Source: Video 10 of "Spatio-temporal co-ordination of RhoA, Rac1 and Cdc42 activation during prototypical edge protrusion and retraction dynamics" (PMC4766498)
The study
The authors grow REF52 rat embryonic fibroblasts in a fibronectin-coated microfluidic chip, apply and then wash out a roughly 30 min pulse of a growth factor (PDGF) or a drug, and image the cell edge, the cytoskeleton and the activity of the GTPases RhoA, Rac1 and Cdc42.

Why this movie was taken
It follows Cdc42 when the drug is Y-27632, a Rho kinase inhibitor that lowers contractility. One serum-starved cell expresses the FRET biosensor Cdc42-2G and Lifeact-mCherry (F-actin), imaged by epifluorescence. Left panel: colour-coded emission ratio of the biosensor, range 1 to 1.29; a higher ratio means more active Cdc42 (the colour key is not shown; warm colours are presumably high). Right panel: F-actin in inverted contrast, so darker means more signal. A red bar marks the Y-27632 pulse. The clock is hours:minutes, 00:00 to 01:30: about 30 min before, 30 min during and 30 min after the pulse, with about 2 min between images. Scale bar 10 µm.

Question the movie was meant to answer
Where in the cell is Cdc42 active, and do its activity, F-actin and the cell outline change when the drug is added and removed?

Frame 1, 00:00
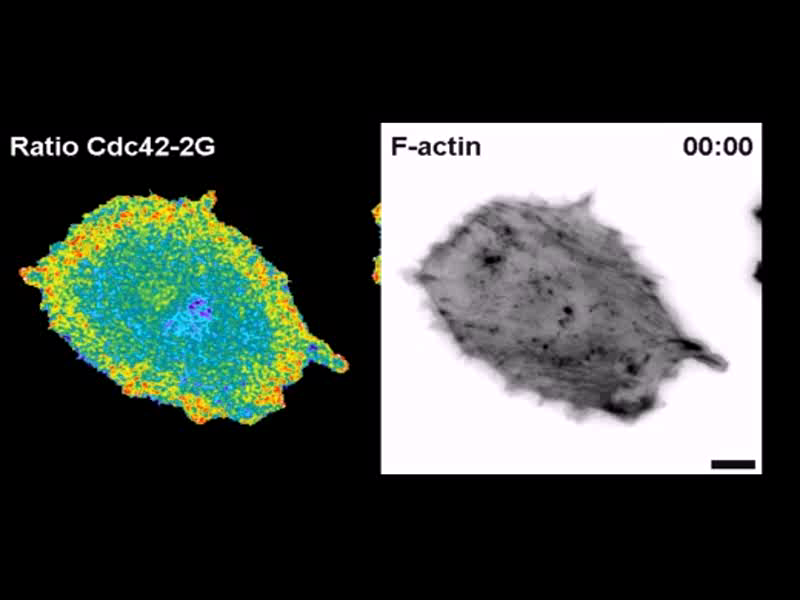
This fibroblast spreads on fibronectin by balancing two actin systems. RhoA, through Rho kinase, keeps myosin II active (by phosphorylating its light chain and restraining the phosphatase) and so tensions stress fibres anchored at adhesions. Cdc42, switched on by GEFs and off by GAPs, promotes filopodia and branched actin at the edge through effectors such as N-WASP. Y-27632 will block Rho kinase, downstream of RhoA, so any change in the Cdc42-2G ratio would suggest that lost contractility, or another Rho kinase output, feeds back onto Cdc42.

No drug is present yet, and the starved cell looks spread and under tension. Lifeact marks thin, roughly parallel bundles along its flanks, and the margin between small points is straight or slightly scalloped, as expected where myosin pulls the edge in between adhesions. A short process at one end holds dense F-actin bundles; it could be a retracting tail or a stable protrusion, which one frame cannot tell. The scattered F-actin puncta may be endocytic or podosome-like structures. Cdc42 activity is already polarised outward: the ratio is high in a patchy band around almost the whole periphery and lowest in the cell centre, with no single front, although the thin edge also gives the noisiest ratio.

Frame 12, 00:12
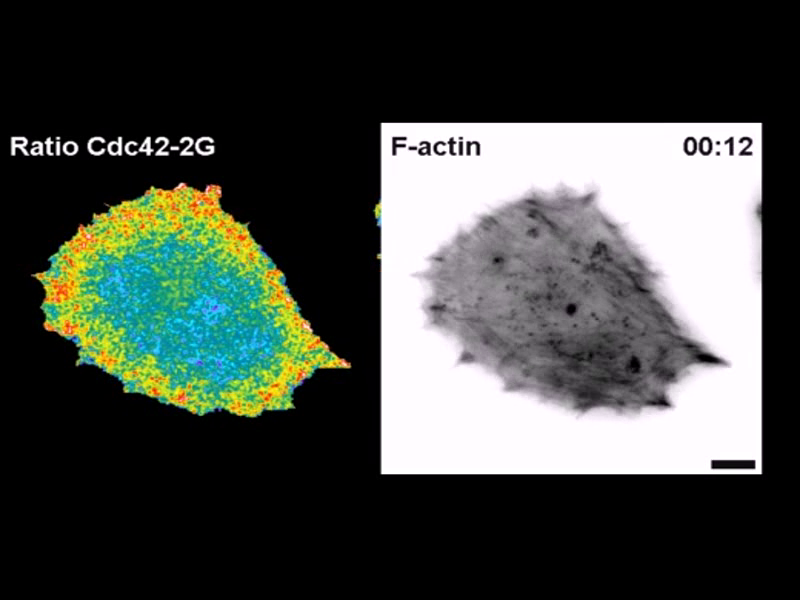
Before any drug, the resting cell keeps remodelling its edge while its overall tension persists: thin lamellae extend and pull back within minutes, stress fibres remain along the flanks, and the cell does not travel. The pointed end opposite the process gathers dense F-actin by 00:02, then withdraws by 00:04 into a blunter, finely toothed margin, probably as myosin pulled on a weakening adhesion. Along the lower flank, faint lamellae at 00:04–00:06 give way to spikes with concave edges between them, consistent with contraction between anchored points.

The process in question is not retracting: its tip holds while its base broadens into a cone, so the tip is probably firmly anchored.

Cdc42 activity stays peripheral, but almost the whole rim rises from 00:00 to 00:06 and partly eases by 00:12, with the largest swing along the lower left flank just as its lamellae come and go. This may reflect GEF activity during protrusion, though thin-edge noise could contribute. Any drug effect must exceed these fluctuations. Some F-actin clusters fade as another forms near the opposite flank, so these are dynamic assemblies.

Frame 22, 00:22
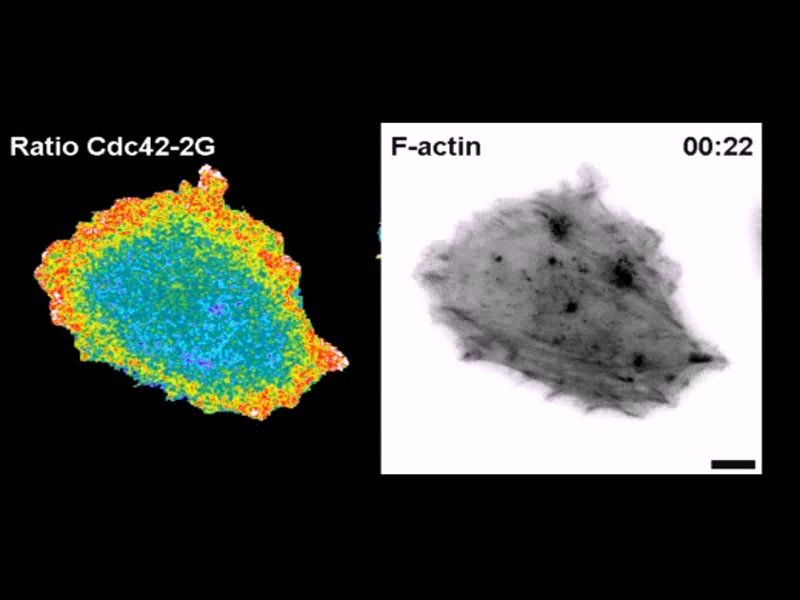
Still without drug, the cell shifts its edge towards protrusion, mainly between 00:18 and 00:22, so part of the margin can spread while Rho kinase is uninhibited. The flank above the anchored process swells from a nearly straight line into lobes. The process itself gains a thin lamella around its tip as its dense actin wedge shrinks, and a projection at the top of the cell lengthens and broadens.

Cdc42 activity follows this pattern: the ratio rises in these lobes, while the lower left flank, still lined by stress fibres and concave between spikes, stays lower. The far end shows both states: it pulls in to an actin-rich, low-ratio spike by 00:18–00:20, then re-extends with a high-ratio rim at 00:22. Active Cdc42 probably supports branched actin there, though thin lamellae also give noisy ratios and the order of cause is unresolved.

Two large F-actin clusters assemble behind the advancing margin, possibly podosome-like. The pre-drug baseline is therefore drifting upward, which complicates attributing later rises to Y-27632.

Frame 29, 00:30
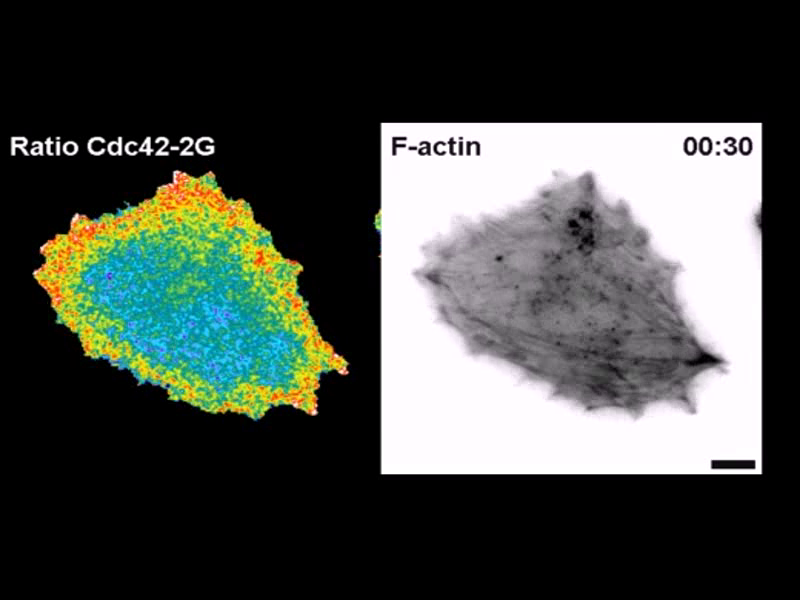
Before any drug arrives (no pulse bar is visible even at 00:30), parts of the cell edge swing back from spreading towards contraction, while the total spread area holds to within about 1%. The lobes on the flank above the anchored process flatten from about 00:26, and by 00:28 stress fibres there converge on the process. Its dense actin wedge regrows while the thin lamella around its tip shrinks, probably because myosin tension is again focused on that adhesion. The far end narrows to a point, and the lower flank stays scalloped between spikes.

Cdc42 activity eases with the loss of lamella: the high-ratio rim thins at the process and far end, though it stays peripheral and the top projection remains high. This fits a protrusion–retraction cycle, but edge thickness could contribute to the ratio change. The fall is only partial: the rim at 00:30 still reads higher than at 00:08–00:18, so the cell meets the drug with a fluctuating and somewhat raised baseline.

The F-actin cluster behind the flattened flank disperses by 00:26, while the upper one grows into a group of discrete dots, which makes podosome-like assembly more plausible, though unproven without adhesion markers.

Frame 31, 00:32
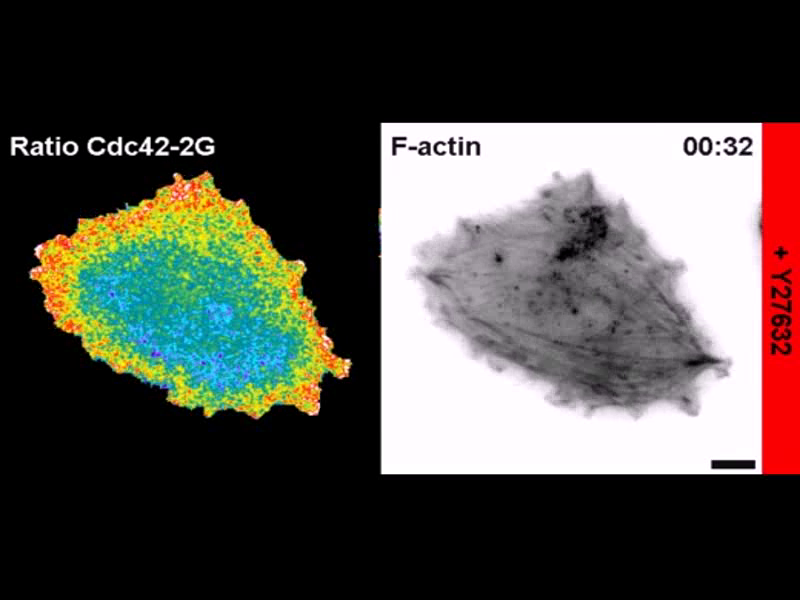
Y-27632 has now reached the chamber, and the cell begins to relax at its anchored tips before its stress fibres come apart. The inhibitor competes with ATP on Rho kinase, so myosin phosphatase is probably starting to outpace phosphorylation of the light chain. The dense F-actin wedge in the process thins while a pale lamella reappears around its tip, the far end pushes small rounded lobes beyond its converging bundles, and several teeth on the lower flank become blunter. Stress fibres still line that flank, so tension is at most partly lost.

Cdc42 activity rises modestly in the rim at both ends and stays low in the centre, consistent with new protrusion. The wedge and rim fluctuated this much before the drug, but the change at several anchor points together favours an early drug effect without proving it.

The podosome-like F-actin cluster enlarges and spreads inward. Its growth preceded the drug, so loss of Rho kinase did not start it, though it may be helping.

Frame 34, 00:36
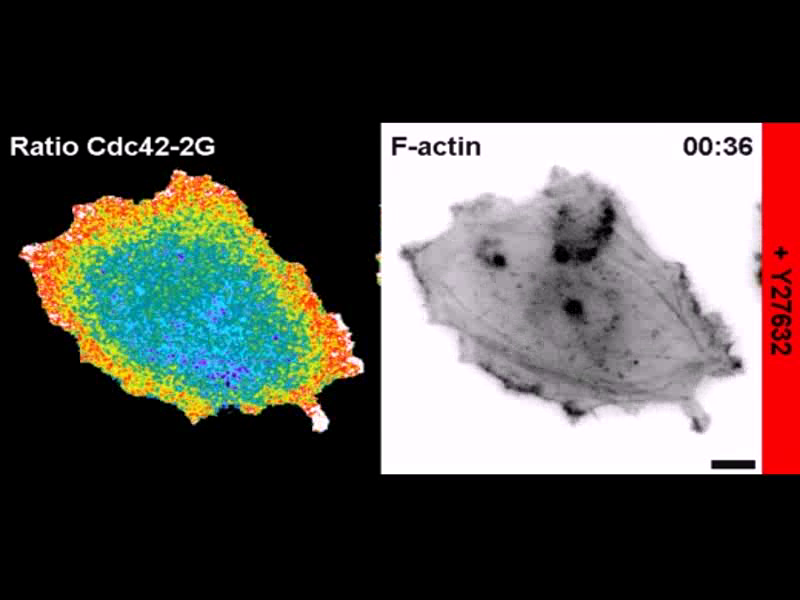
Within about six minutes of Y-27632 arriving, the cell is exchanging contractile actin for protrusive actin and spreading, now beyond its pre-drug fluctuations: its area has grown about 12% since 00:30. The stress fibres thin, and the dense wedge in the anchored process shrinks by 00:34 and is largely gone by 00:36. Less active myosin probably lets these bundles come apart, and reduced LIM kinase activity may also free cofilin to sever them. The adjoining flank spreads into a broad lamella that absorbs the process, with dense, ruffle-like F-actin at its edge and along parts of the lower flank.

Cdc42 activity steps up in the same minutes. By 00:34 the outermost 2 µm or so reads higher than at any time before the drug, and by 00:36 the area of margin near the top of the ratio range is about twice that at 00:32, while the centre stays low. The gradient therefore steepens, chiefly at the very edge, where thinning could exaggerate it. A corner of the lower flank draws out into a stalked, high-ratio process, whereas the margin beside it stays concave and lower, so relaxation is uneven.

The F-actin clusters rearrange: the upper one opens into a crescent of large dots, and a central spot enlarges. This resembles a podosome rosette, although a dorsal ruffle is possible.

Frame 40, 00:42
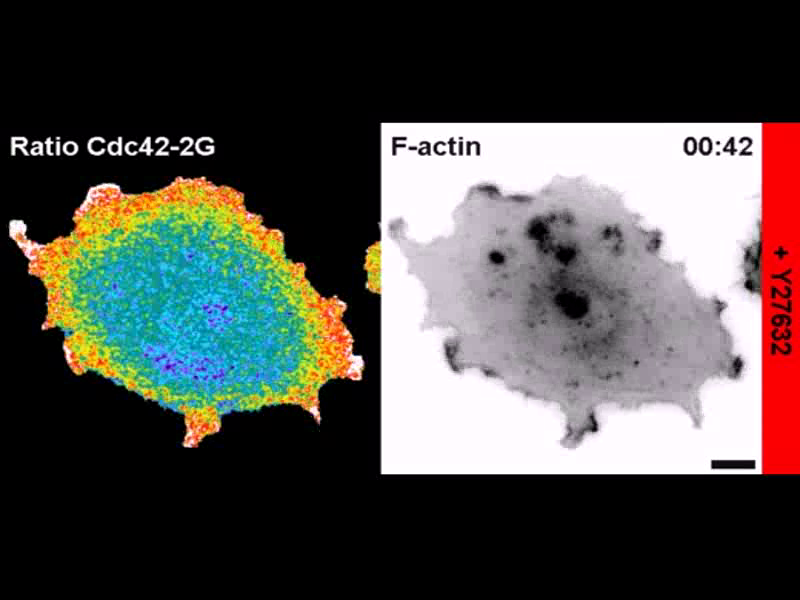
Twelve minutes after Y-27632 arrived, the cell has dismantled its visible stress fibres: they fade by 00:38, only traces remain at 00:40, and none are distinct at 00:42. With Rho kinase blocked, lost myosin tension and probably more cofilin severing remove these bundles. Protrusion then breaks into separate small sites. A foot grows from the middle of the lower flank, the far end extends a stalked knob, and dense F-actin caps several tips and a lobe at the top. The margin between them stays concave, so residual cortical or membrane tension may still act between adhesions.

Cdc42 activity is highest at the far-end knob, the top lobe and the anchored tip, but the rim elsewhere is no stronger, and narrows in places, so the gradient is not simply steepening. The earlier stalked process withers to a spike, showing that these protrusions are transient.

The F-actin crescent breaks into smaller clusters while the central spot enlarges, perhaps using actin freed from stress fibres. Such fragmentation fits remodelling podosome clusters, still without proof.

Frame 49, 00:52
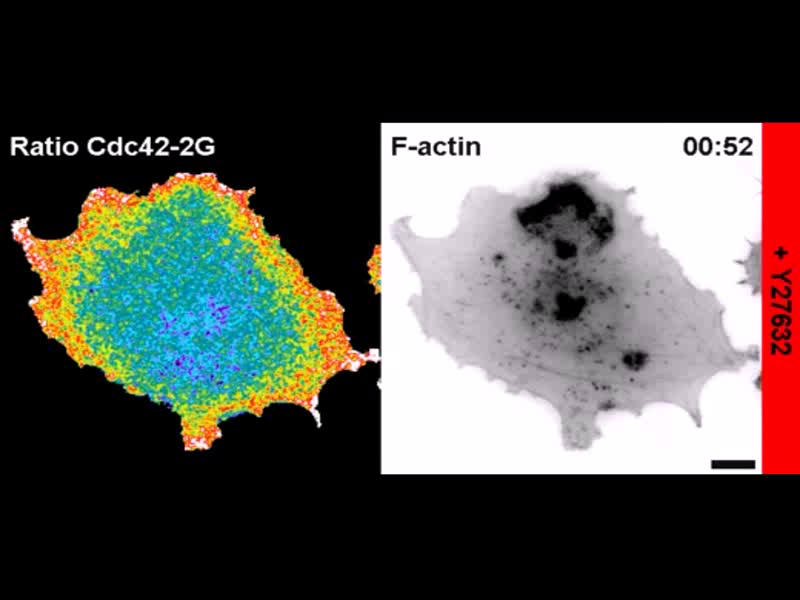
Twenty-two minutes into Y-27632, the cell is at about its greatest spread, some 20% larger than just before the drug, and shifts its dense F-actin from the edge caps into a large internal arc. The fragments I described at 00:42 are giving way to an assembly that thickens by 00:44, spreads sideways by 00:48 and reaches the upper margin by 00:52, clearing behind its outer front. The actin is probably turning over as a wave, assembling ahead and disassembling behind. Fibroblasts of this line can build podosome-like adhesions on membranes that bear little traction [PMC7070051], so loss of tension could favour such structures, but a dorsal ruffle remains possible. A new dotted cluster near the anchored process favours podosomes, while the central aggregate persists.

Cdc42 activity does not follow this actin. The rim holds the higher level it reached early in the pulse, and the low-ratio interior reaches up beneath the arc, although whole-depth epifluorescence could hide local activation at the base.

The foot on the lower flank and the far-end process persist without strong actin caps, and the anchored process lengthens by at least 3 µm, to the border of the imaged field. The margin beside the far end becomes deeply concave, so some tension remains. Faint fibres along the lower flank suggest that bundle loss is incomplete.

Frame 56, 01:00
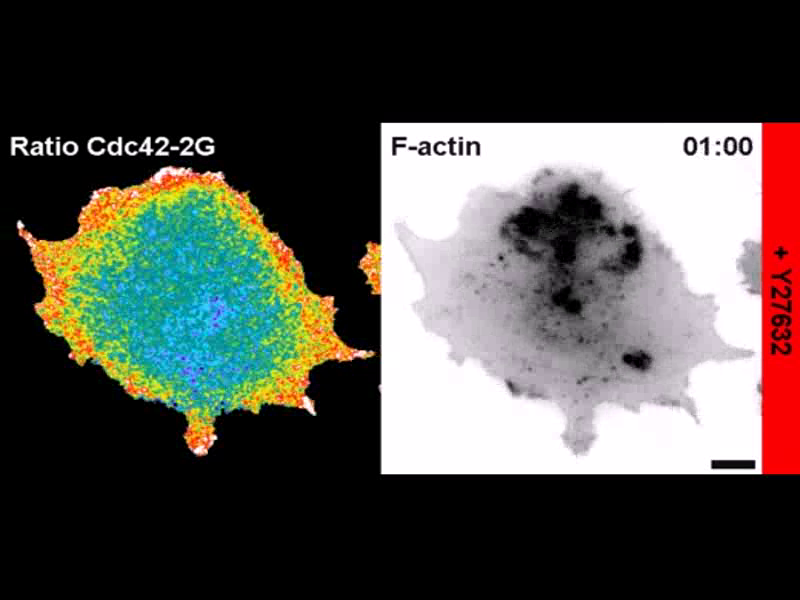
Near the end of the pulse, with the bar still present at 01:00, the cell settles into a low-tension state in which actin keeps turning over while its spread stops growing and slips back by about 4%. The faint fibres along the lower flank dim until only traces remain at 01:00, so bundle disassembly was slow there and perhaps never complete. The margin between the foot and the anchored process fills in and gains short F-actin-rich edges, while the foot narrows to a stalk and the far-end knob thins to a spike. Relaxed cortical tension probably lets lamella advance between anchors.

The F-actin arc fragments at 00:54, then regrows by 00:58 into separate lobes and a curved flank that moves outward. This is less regular than the single expanding wave I proposed, and fits repeated local assembly of podosome clusters or dorsal ruffles. In Src-transformed fibroblasts, Y-27632 makes podosome rosettes split more often [PMC5765046], which would suit this fragmentation if these are podosomes. The central aggregate splits and shrinks.

Cdc42 activity rises most at the upper margin, where small lamellae protrude beside this actin, yet remains low beneath most of it. Elsewhere the high rim persists and eases slightly, mainly where the foot and far-end knob thin.

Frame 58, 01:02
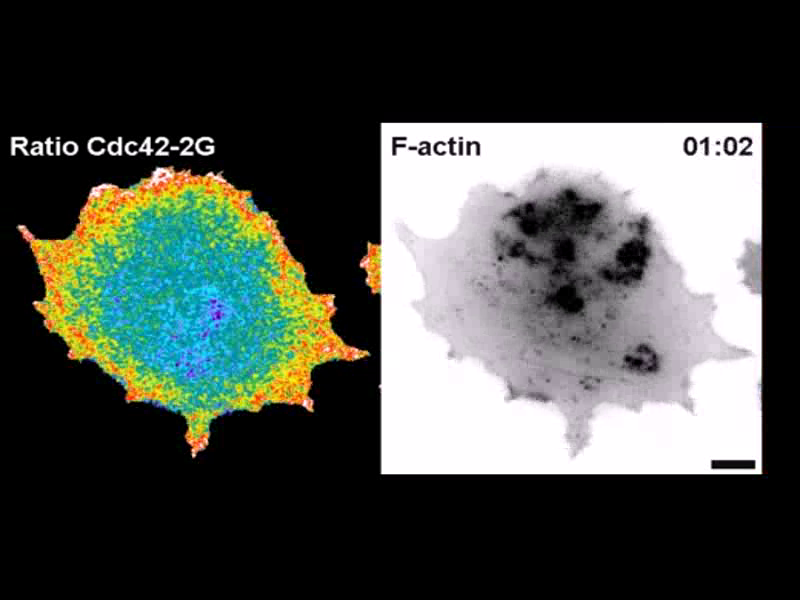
Y-27632 has just been washed out (the pulse bar is gone), and the cell already shows what may be the first return of tension. The inhibitor binds reversibly, so as it leaves, Rho kinase can again phosphorylate myosin light chain and restrain its phosphatase. The foot on the lower flank narrows to a spike and several neighbouring corners sharpen. Faint linear actin along the lower flank follows the course of the fibres that dimmed during the pulse, so it is more likely a surviving trace than a new bundle. The foot was already thinning before washout, so one time point cannot prove recovery.

Cdc42 activity eases in the foot and along parts of both flanks, and the rim as a whole drops to its lowest level since 00:32, while the upper margin keeps its strongest patches. This fits less protrusion as contractility returns, although the easing had begun in the last minutes of the pulse.

The internal actin assemblies persist but rearrange: the upper mass breaks into patches, its outer flank thickens, and the compact cluster near the anchored process opens into a ring of dots. That ring strengthens the podosome-rosette interpretation there, still without adhesion markers.

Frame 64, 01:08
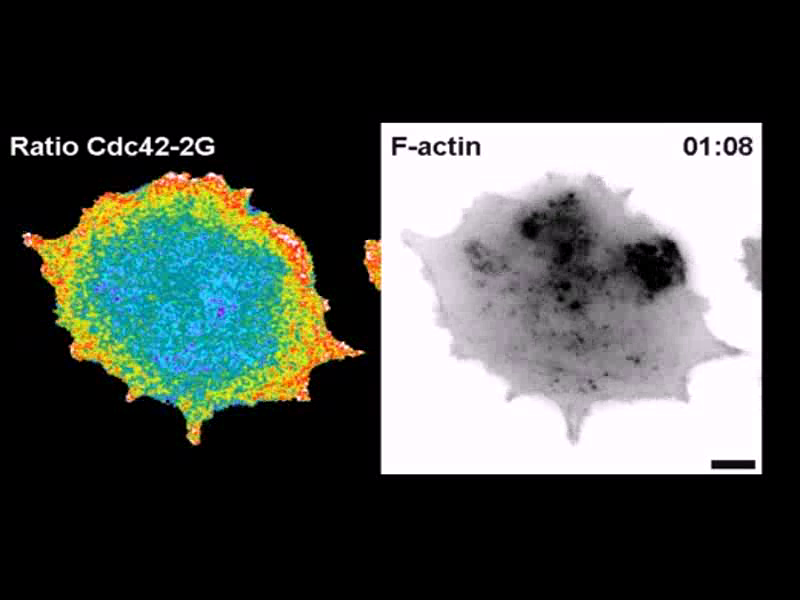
Six to eight minutes into washout, the cell regains some edge tension, but its stress fibres have not clearly returned. The lower foot narrows further to a tapered spike and begins to shorten, the short F-actin-rich edges beside it are gone by 01:04, the anchored process starts to draw back at 01:08, and the spread area is falling. The faint line along the lower flank persists without yet thickening into a bundle. Myosin activity may be recovering before bundles and adhesions can rebuild.

The internal actin is redistributed: the dotted ring collapses by 01:04 and is nearly gone by 01:08, and the central aggregate splits and shrinks. Meanwhile the assembly on the flank above the anchored process moves outward and condenses against the margin, which bulges. Its opposite counterpart also shifts outward, then fades. This local travel partly revives the wave idea, probably through assembly ahead and loss behind.

Cdc42 activity falls around the outermost rim: by 01:04–01:08 the area of margin near the top of the ratio range is about a third smaller than at 01:00, while the zone a few micrometres inside hardly changes. The upper margin eases most, whereas the bulging rim stays high. The fall fits a reversible effect of the drug on edge activity, but less protrusion and a thicker edge could give the same reading, and the rim remains above its level at 00:30.

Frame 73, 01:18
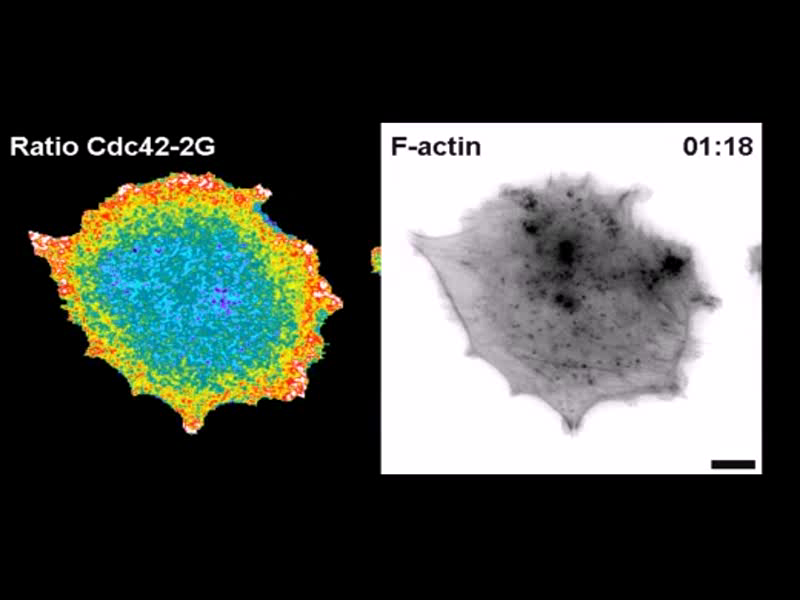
Between about ten and eighteen minutes after washout, the cell rebuilds contractile actin, so the lag seen at 01:08 was probably the time bundles needed to reassemble. As Rho kinase recovers, myosin is probably again bundling and tensioning filaments: by 01:12 F-actin lines the flank below the far end, and the faint line across the lower cell thickens into an arc, as if surviving filaments were being reinforced. By 01:18 fibres converge on the far end. Small teeth smooth into taut concave edges between fewer anchors. The lower spike shortens onto an actin-dense tip, and the long-anchored process retracts steadily, about 10 µm between 01:08 and 01:18, leaving a bundled edge with fine fibrils outside, probably retraction fibres.

The podosome-like assemblies shrink as fibres return: the upper one disperses into spots, while the flank one slides along the margin and condenses.

Cdc42 activity stops falling at about 01:10 and then partly recovers. It dips in the flank rim at 01:12, then rises in a new knob there and at the upper margin by 01:18, while a low-ratio sliver marks the notch between them, possibly a motion artefact. The rim thus rises while bundles return, so renewed tension redistributes active Cdc42 and does not by itself keep it low.

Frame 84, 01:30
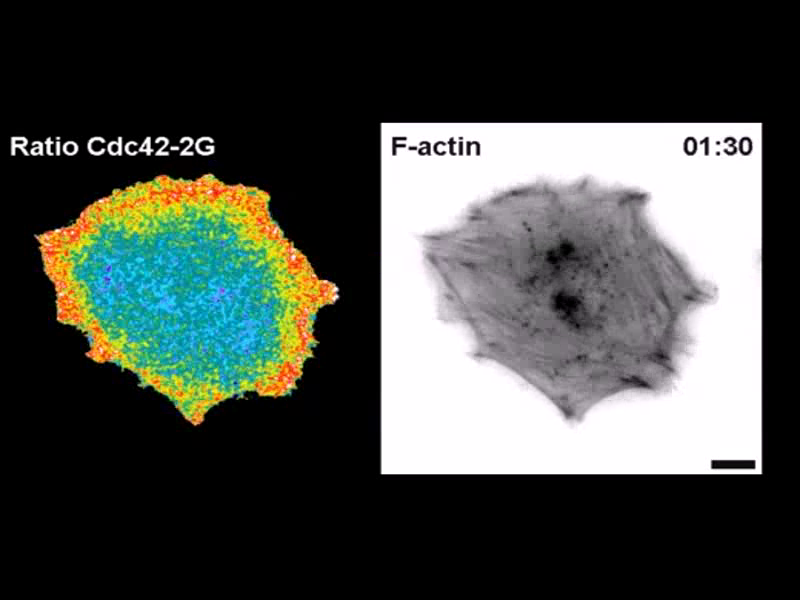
The cell restores its contractile network by the end of washout, so the loss of stress fibres under Y-27632 is reversible, and so is most of the spreading: the area falls to within about 3% of its value at 00:30. Bundles appear along the flank above the former anchored process by 01:22, spread across much of the cell by 01:26, and by 01:30 end in dense streaks at the margin, probably at strengthened adhesions. Recovered Rho kinase is probably tensioning myosin and, through LIM kinase, protecting filaments from cofilin.

The peripheral podosome-like assemblies disappear in turn: the flank cluster is gone by 01:20, while the upper ones reach the margin by 01:24 and are largely lost by 01:26, as bundles take their place. The central aggregates persist, so fibre recovery does not remove all such actin.

Cdc42 activity broadens where the upper margin bulges at 01:22–01:24, then narrows, and its strongest rim patches ease by 01:30. The rim nevertheless ends higher than at 00:30, although fibres and area have largely recovered, so rim activity does not simply track either. The high rim and low centre remain throughout: Rho kinase inhibition apparently changes where the edge protrudes, and may raise edge activity for a time, without resetting Cdc42 polarity. One cell with a fluctuating baseline cannot settle the size of that effect.

